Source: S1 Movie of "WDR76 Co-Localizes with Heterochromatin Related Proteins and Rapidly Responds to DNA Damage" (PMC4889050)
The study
The authors identify proteins that associate with WDR76, a poorly characterised human protein whose yeast homologue has been linked to chromatin and DNA repair. They also use a laser to damage DNA in a small part of the nucleus of living cells, and image tagged proteins before and after.

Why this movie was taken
It is the basic live recording of WDR76 alone in the laser damage test. The cells are human HEK293FRT cells stably expressing Halo-WDR76, labelled with the fluorescent HaloTag ligand TMRDirect; grey brightness reports Halo-WDR76. Hoechst, a DNA dye, was added about 1 h before to sensitise the DNA to the laser, and is not the signal shown. A 405-nm laser was applied for about 5 s to a stripe of about 1 × 9 µm across the nucleus; in the matching figure, three cells were damaged. Single panel, spinning disk microscope, 40x objective. The printed clock runs from 0 s (before the laser, according to the figure legend) to 64 s. Scale bar 5 µm.

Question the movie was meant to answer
Does the distribution of WDR76 in the nucleus change after local laser damage to DNA, and if so, where and when?

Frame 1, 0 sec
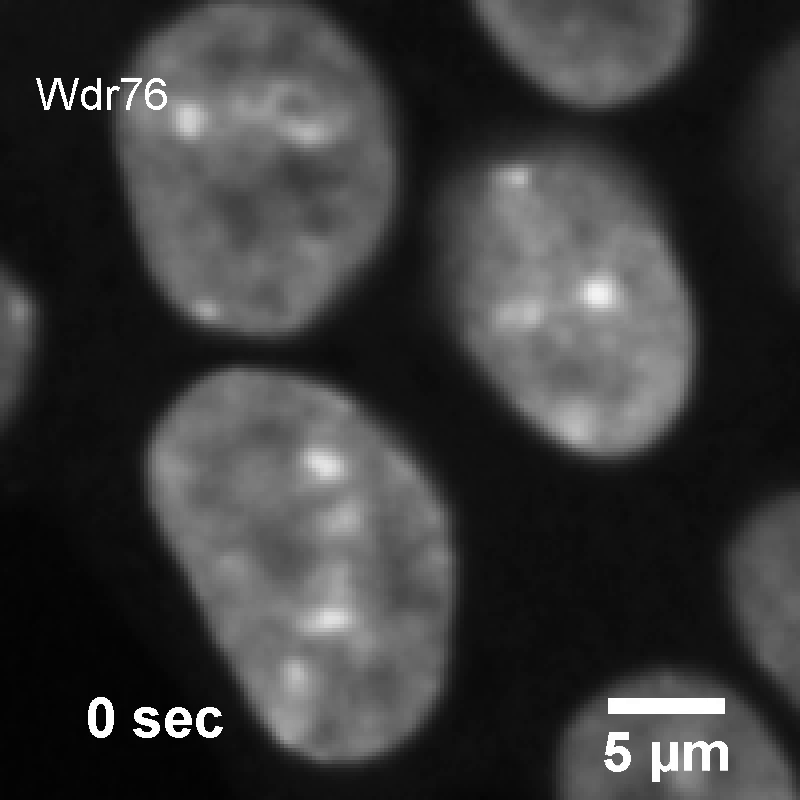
HEK293 cells hold Halo-WDR76 almost entirely in the nucleus, with cytoplasm near background, as expected of a chromatin-linked protein. WDR76 has WD40 repeats, which typically fold into a β-propeller that docks other proteins. Its yeast homologue Cmr1 binds DNA, with a preference for UV-damaged DNA, so human WDR76 may also act in the damage response. The laser will test this: Hoechst in the DNA absorbs 405-nm light, and the stripe should receive a mixture of strand breaks and base lesions. Repair factors typically reach such sites within seconds to minutes, by diffusing through the nucleus and being retained there.

At this pre-laser baseline, WDR76 has two visible pools. Most is spread unevenly through the nucleoplasm and is weaker in rounded areas that are probably nucleoli. The rest is concentrated in a few foci per nucleus, some beside these dim areas and others at the nuclear edge. Those are common places for heterochromatin, so the foci may be compact chromatin, though no marker here confirms it; Hoechst-related stress or tagged-protein expression could also contribute. The foci are scattered and discrete, even where several roughly line up in one nucleus, and no nucleus has a continuous stripe. Recruitment must therefore appear as new, stripe-shaped enrichment, distinct from these existing foci.

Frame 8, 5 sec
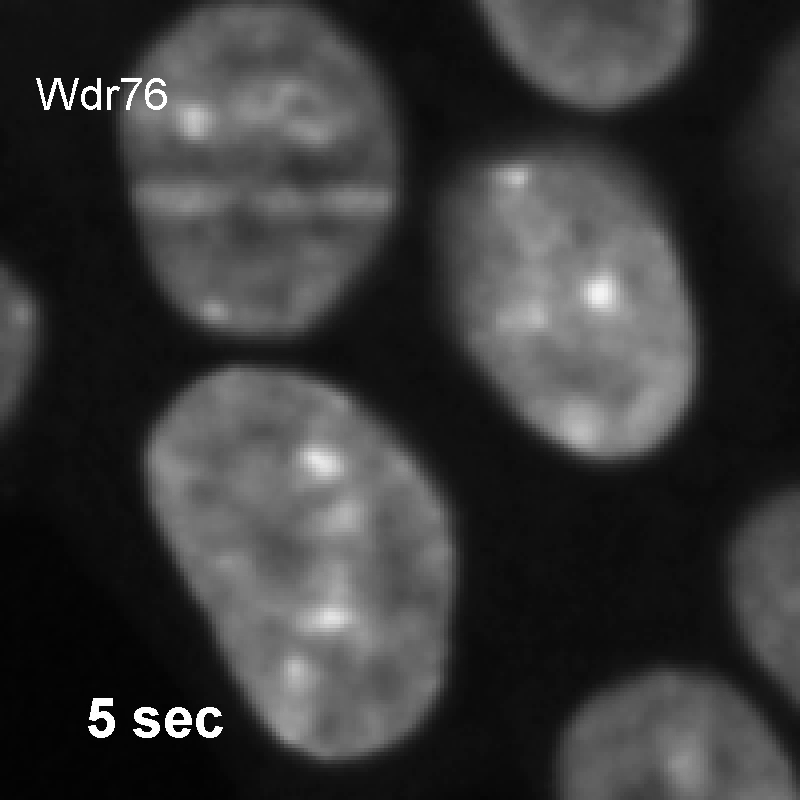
WDR76 is now gathering on laser-damaged chromatin in one nucleus, forming a continuous new stripe across its full width. The stripe is faint at 3 s, climbs steadily and is clear by 5 s, away from the old foci. Neighbouring nuclei show no stripe and keep their pattern, so this is a local response.

The laser probably hit this cell between the 2 and 3 s frames, where several nuclei change abruptly together. A 5 s exposure cannot fit between those frames, so the printed clock probably leaves out some time. Across that break this nucleus loses roughly a tenth of its total WDR76 signal while its neighbours lose none, which fits laser bleaching of the tag. Afterwards the total holds while the stripe brightens and the nucleoplasm and foci fade further. WDR76 already in the nucleus must therefore be diffusing in and being retained; new synthesis is far too slow. The stripe weakens where it crosses a probable nucleolus, as expected if binding follows chromatin.

The movie cannot show whether WDR76 binds damaged DNA directly or an early signal such as poly(ADP-ribose), which in other cells also forms within seconds.

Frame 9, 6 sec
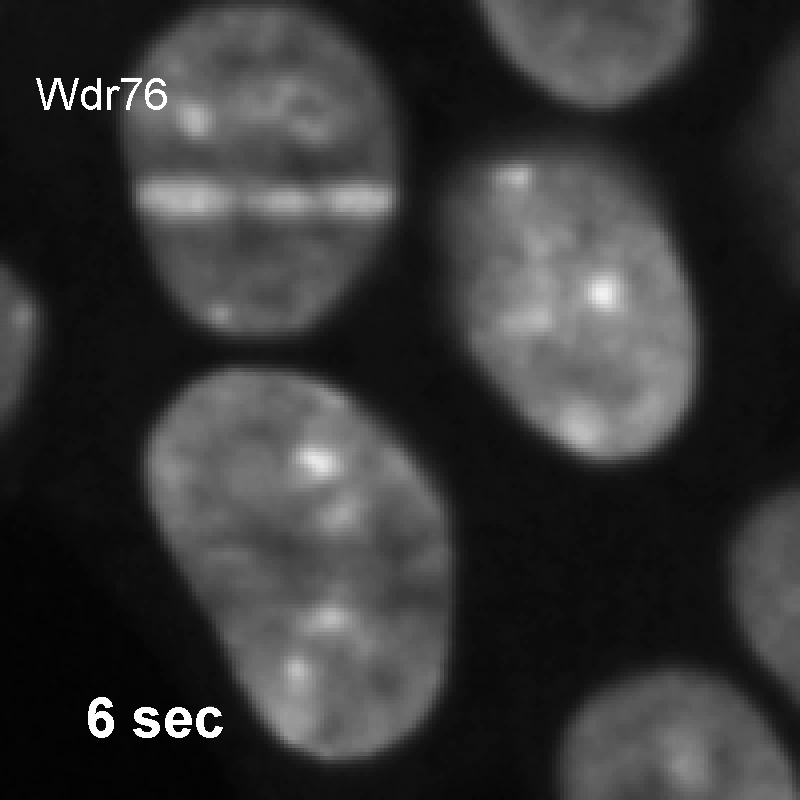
In the first damaged nucleus, WDR76 has loaded much further onto the stripe, so binding sites there are not yet saturated. The large gain since 5 s probably did not take one second: several nuclei change abruptly at this frame, and the step is about what several seconds of the earlier steady growth would give. Recording probably paused while the laser treated the next cell. The stripe stays narrow, suggesting that WDR76 is held close to the damaged chromatin, and its thinner segments persist, probably where there is less chromatin to bind. The old foci and nucleoplasm in this nucleus dim further while its total signal holds, so a limited mobile pool is being redistributed rather than bleached.

The nucleus just below has now been hit. It loses a little over a tenth of its total WDR76 signal at once, most strongly in a broad band across its middle, and the focus bordering that band weakens while the focus farther away stays bright. The undamaged neighbour at the right keeps its pattern, so this is laser bleaching of the second cell's tag, not a field-wide change. A faint streak inside the band may be early recruitment, but it is not yet a convincing stripe.

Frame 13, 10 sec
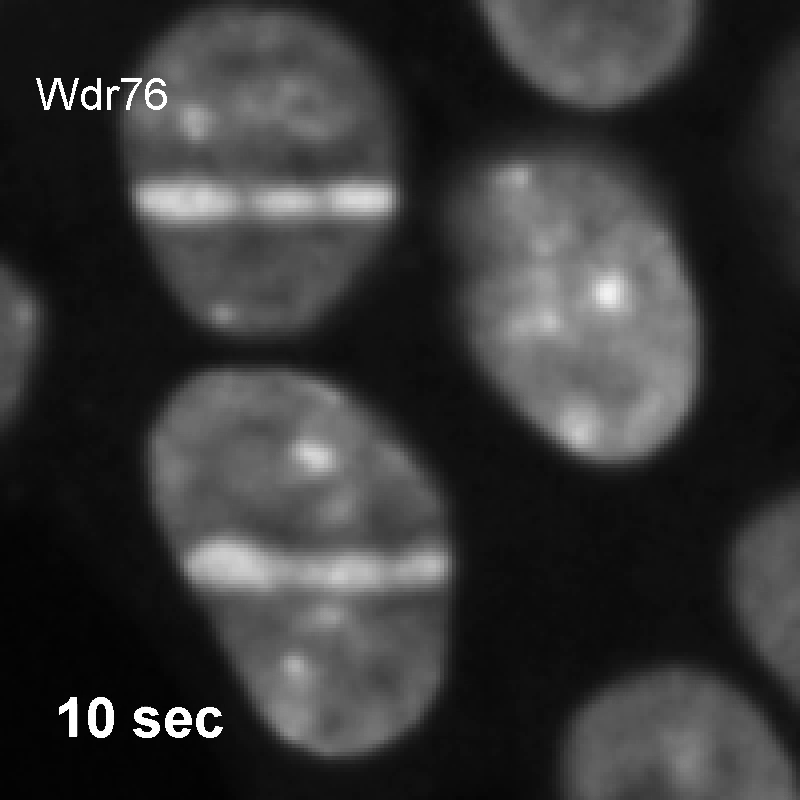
WDR76 now assembles on damaged chromatin in the second nucleus, repeating the first cell's response. The faint streak at 6 s was early recruitment: it strengthens through 8 s, is a strong, continuous stripe by 9 s, and gains a little more by 10 s. The step between 8 and 9 s is probably a gap in the recording rather than a burst of binding, because the first stripe steps up and other nuclei shift at the same moment. The gradual gains on either side better represent the pace of loading.

The stripe lies within the earlier dim band, and the nucleoplasm and foci on both sides fade as it grows. The nucleus's total WDR76 signal stays level meanwhile, which fits capture of mobile WDR76; laser bleaching accounts for the initial loss only. The slow growth from a dimmed band also argues against laser-converted Hoechst, a known source of false stripes (PMC6392149), which should glow as soon as it is lit. The stripe is thickest at one nuclear edge, probably reflecting local chromatin density or uneven damage.

The first nucleus gains more slowly than before, as its free pool runs low or its sites fill. The neighbour at the right has no stripe and keeps its brightest focus.

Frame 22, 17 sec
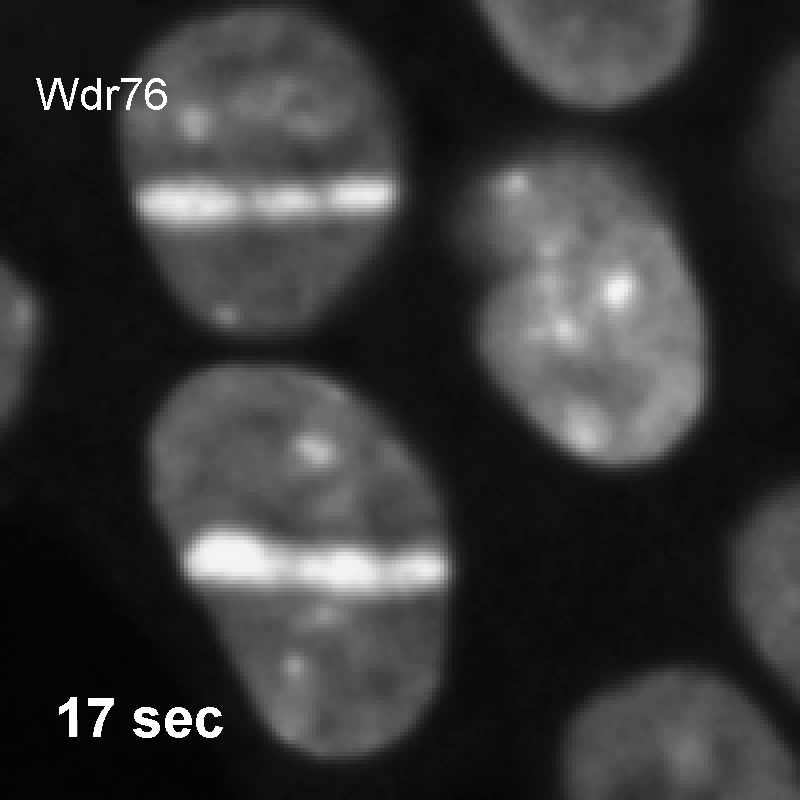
WDR76 keeps accumulating on damaged chromatin in the second nucleus, and by 17 s this stripe outshines the first cell's. Its gain looks stepwise, at 12 s and again at 16 s, but other nuclei jump in those same frames, so these steps probably mark unrecorded time and the binding itself was continuous. The densest segments now reach the display limit, which could hide further gain. Nucleoplasm and old foci on both sides fade while the nucleus's total signal holds, so the foci probably exchange WDR76 with the mobile pool rather than hold it permanently.

In the first nucleus the stripe gains only a little, nearing a balance between binding and release or running short of free protein. Both stripes remain narrow but tilt slightly, in opposite directions. WDR76 is therefore probably riding on chromatin that shifts as each nucleus deforms, rather than marking a fixed laser path.

The neighbour at the right shifts by about half a micrometre and becomes more indented on one side, yet keeps its foci, its total signal and no stripe, so this is cell motion rather than WDR76 recruitment. A second unstriped neighbour, cut off by the lower border of the field, dims gradually. It may be leaving focus, or losing WDR76 to damage outside the view.

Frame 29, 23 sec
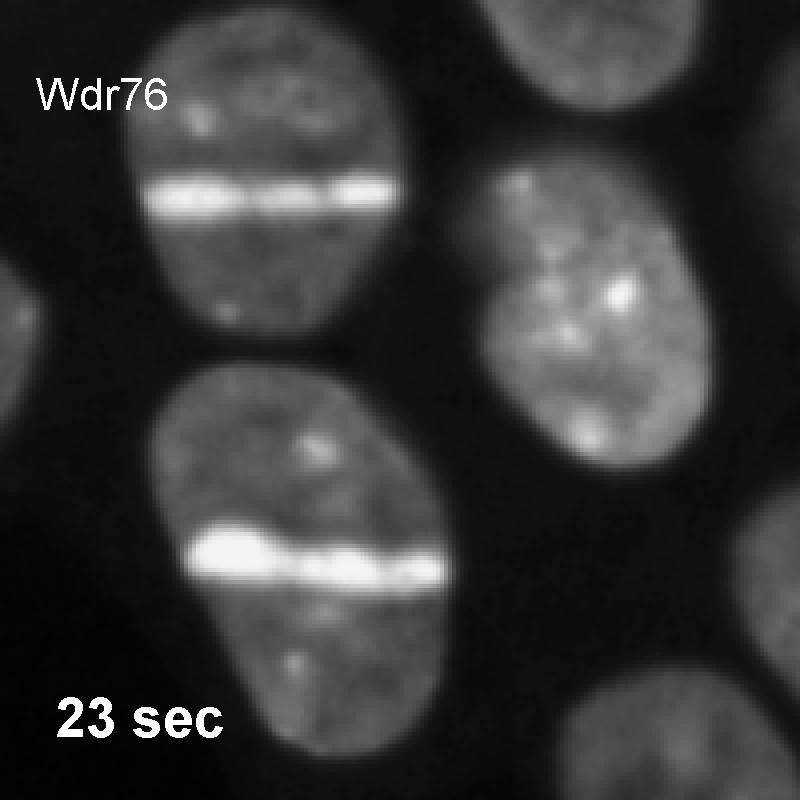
WDR76 loading has entered a slow phase. In the first nucleus the stripe gains only slightly, so binding and release on damaged chromatin are probably close to balance, although few free molecules may remain to capture. The second nucleus, damaged later, still gains a little: its stripe fills in between the dense segments and thickens slightly at the heavily loaded edge. Those segments are at the display limit, so some of the apparent widening could be saturation rather than WDR76 spreading into neighbouring chromatin.

The old foci in both damaged nuclei remain visible though weak, suggesting that some WDR76 stays bound there or keeps exchanging with the depleted pool. The second stripe tilts slightly more as its thick end shifts, supporting the idea that WDR76 moves with its chromatin.

The neighbour at the right still has no stripe and its total WDR76 signal is unchanged, so imaging itself bleaches little. Its upper-edge focus weakens while the one at its lower edge brightens, which fits a nucleus tilting slightly through the focal plane. The neighbour cut off by the lower border keeps dimming without a visible stripe.

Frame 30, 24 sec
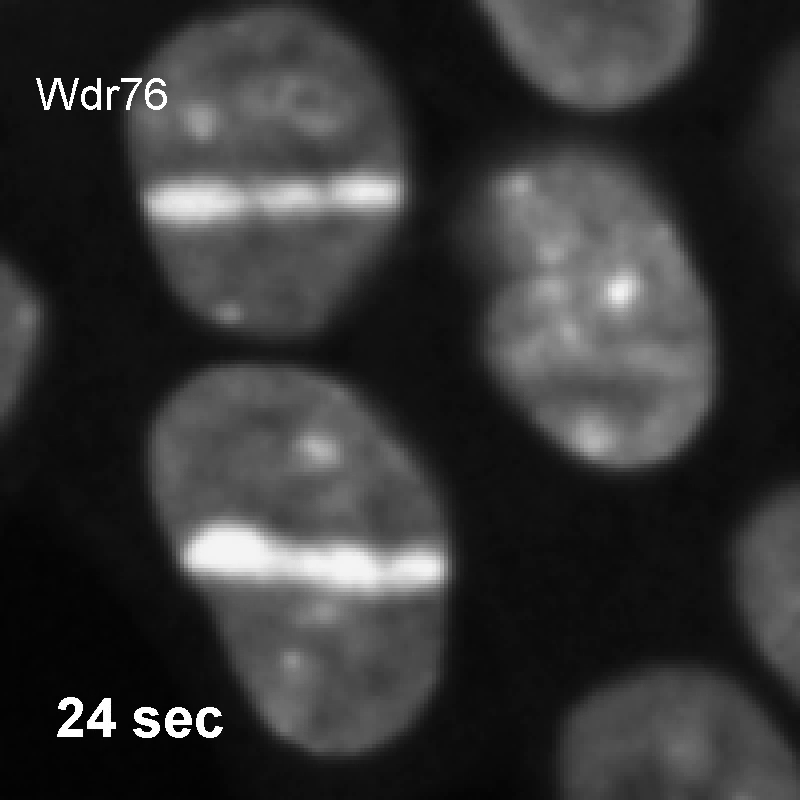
The third nucleus, until now the undamaged comparison, has probably just been hit and may be starting to recruit WDR76. It loses about a tenth of its total WDR76 signal in this single step, after holding steady through 23 s, which fits laser bleaching of the tag. A faint, broken streak appears across its lower half, with new patches on either side of the middle where 23 s showed no such line. The nucleoplasm just below darkens across a wider band, and the focus nearest the streak weakens, while the brightest focus, farther away, largely holds. This repeats the second nucleus at 6 s. As there, time probably passed unrecorded between this frame and the last. A small change in focus or nuclear shape could still mimic part of the pattern, and the streak, no brighter than the nucleoplasm before the laser, is not yet a convincing stripe.

In the other two nuclei, WDR76 stays on the damaged chromatin with little net change, so this new dimming is local to the third cell.

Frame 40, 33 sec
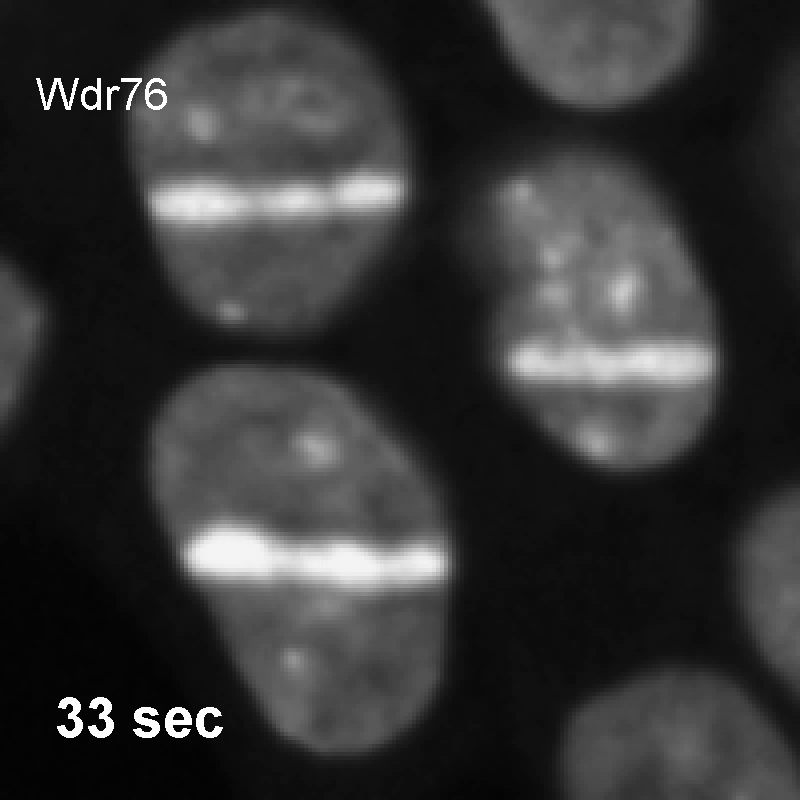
WDR76 assembles on damaged chromatin in the third nucleus, confirming that the streak at 24 s was early recruitment rather than a change of focus or nuclear shape. A continuous stripe is clear by 26 s and strengthens smoothly through 33 s. No nucleus jumps during this stretch, so it is the best record of the pace so far, and it supports reading the second cell's abrupt steps as missing time. All three damaged cells have now responded within seconds, so recruitment is reproducible, and no unstriped neighbour forms a line.

This stripe is more even along its length, probably because it crosses less nucleolar space. As it grows, the nucleus's brightest focus fades progressively and the nucleoplasm dims, even well away from the line, while the nucleus's total signal stays level. WDR76 is therefore moving onto the stripe rather than being bleached, and foci probably exchange it with a shared mobile pool.

The second nucleus holds its stripe, though saturation would hide small changes, and the first stripe is level. Binding there has probably plateaued, with release offsetting arrival, and WDR76 remains clearly retained at least 30 s after damage.

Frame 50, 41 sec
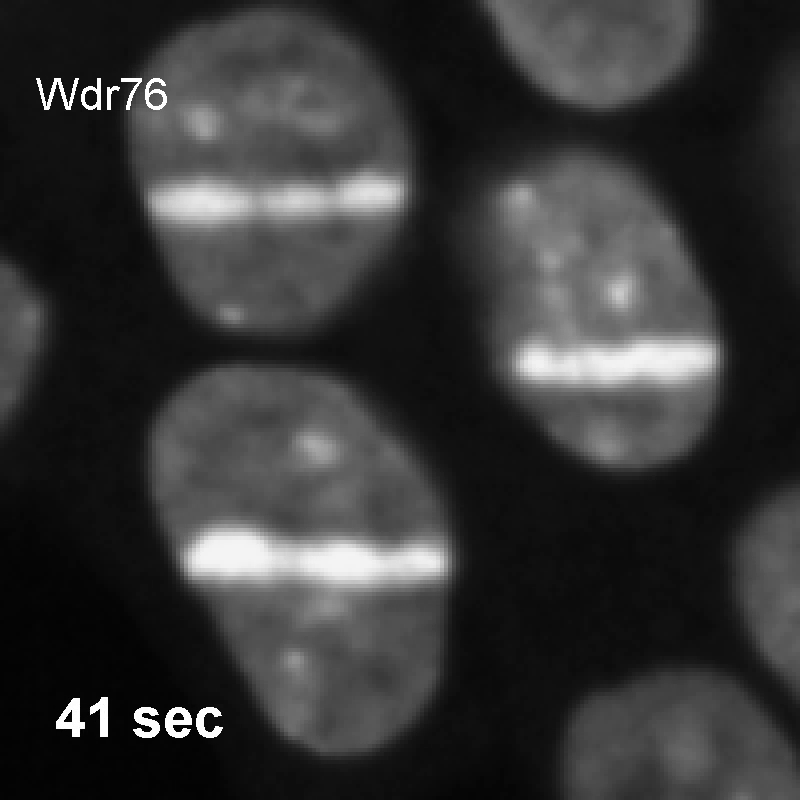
WDR76 is still loading onto damaged chromatin in the third nucleus, while the two cells damaged earlier hold nearly steady. The third stripe brightens gradually and ever more slowly, with about half its length now near the display limit. It is still gaining 17 s after its first streak, as its nucleoplasm falls further below the line. The cells damaged earlier do not gain with it, so the pace follows each cell's own damage rather than a field-wide change.

The third nucleus loses WDR76 from its foci unevenly: the one below the stripe weakens and blurs but stays distinct, and the brightest one shrinks, while the one at the upper edge persists. Foci probably release WDR76 at different rates, although slight nuclear movement through the focal plane could contribute.

In the first two nuclei the weak foci barely change and the first stripe is only slightly dimmer than at 33 s, consistent with binding near balance with release, though the second stripe's saturated segments could hide small changes. None of the stripes clearly spreads or disperses, so WDR76 remains confined to damaged chromatin for more than 35 s in the first cell.

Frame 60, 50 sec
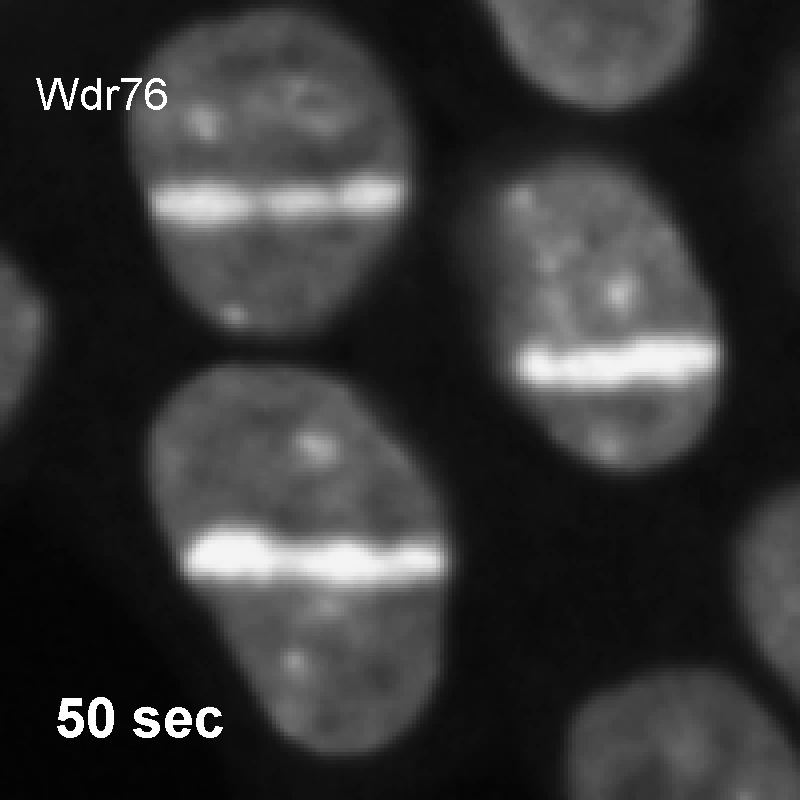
WDR76 loading is now slowing in the third nucleus too, about 25 s after its first streak. Its stripe still gains a little, mostly by filling the weaker gaps between dense segments, so the remaining binding sites are probably being occupied as the free pool runs down. Much of this stripe is now near the display limit, so a small further rise could be hidden.

The upper-edge focus in this nucleus, which held at 41 s, now weakens, while the focus below the stripe stays distinct. Foci probably release WDR76 at different rates, but this nucleus is also shifting slightly and its stripe tilts a little, so movement through the focal plane may contribute. The tilt again fits WDR76 being carried by its chromatin.

The first two stripes stay narrow and hold nearly steady, the first slipping very slightly. This is consistent with stable retention or with continuous exchange close to balance; near-steady brightness cannot distinguish these. Unstriped neighbours still form no line.

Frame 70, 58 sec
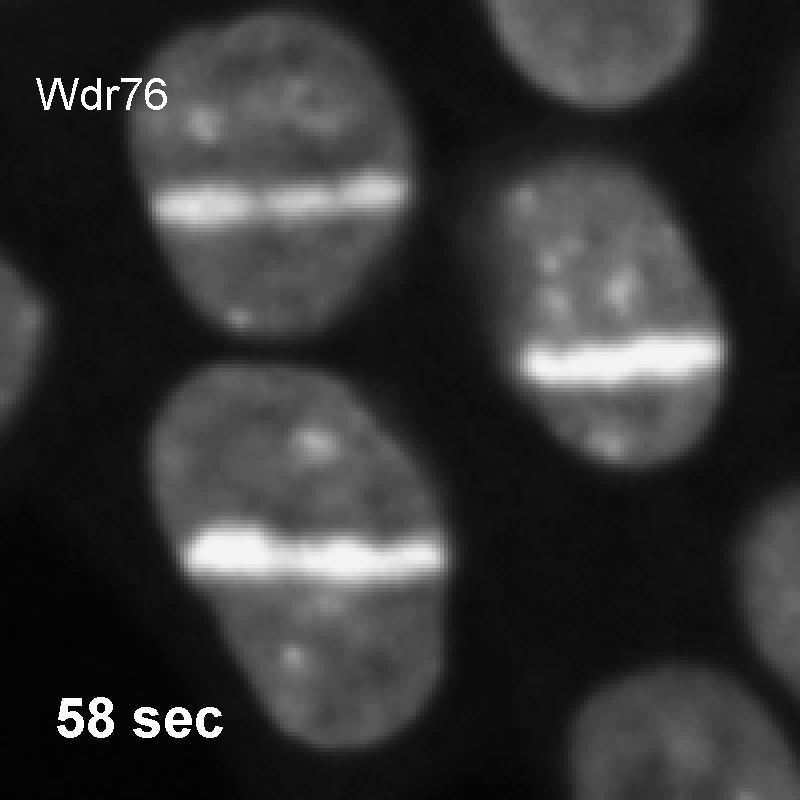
WDR76 is now close to a steady state on damaged chromatin in all three nuclei. The third stripe gains only marginally, about 34 s after its first streak, but nearly all of it is at the display limit, so slow gain or loss there could be hidden. The first stripe, which is below that limit, is the better guide: it has lost about a tenth of its enrichment since 33 s. Over that time its nucleus's total signal is almost unchanged, the nucleoplasm on one side of the stripe recovers very slightly, and the unstriped neighbour above does not dim. WDR76 is therefore probably starting to leave slightly faster than it arrives. Bleaching explains this less well, though a small focus shift could contribute.

In the third nucleus, small foci beside the stripe sharpen while the brightest focus becomes weaker and more elongated. Foci becoming clearer at this stage do not fit simple depletion, so chromatin moving through the focal plane probably explains some of the earlier uneven fading too.

The stripes shift and tilt slightly with their nuclei yet stay narrow, so WDR76 remains held on its chromatin for nearly a minute or more in the first cell.

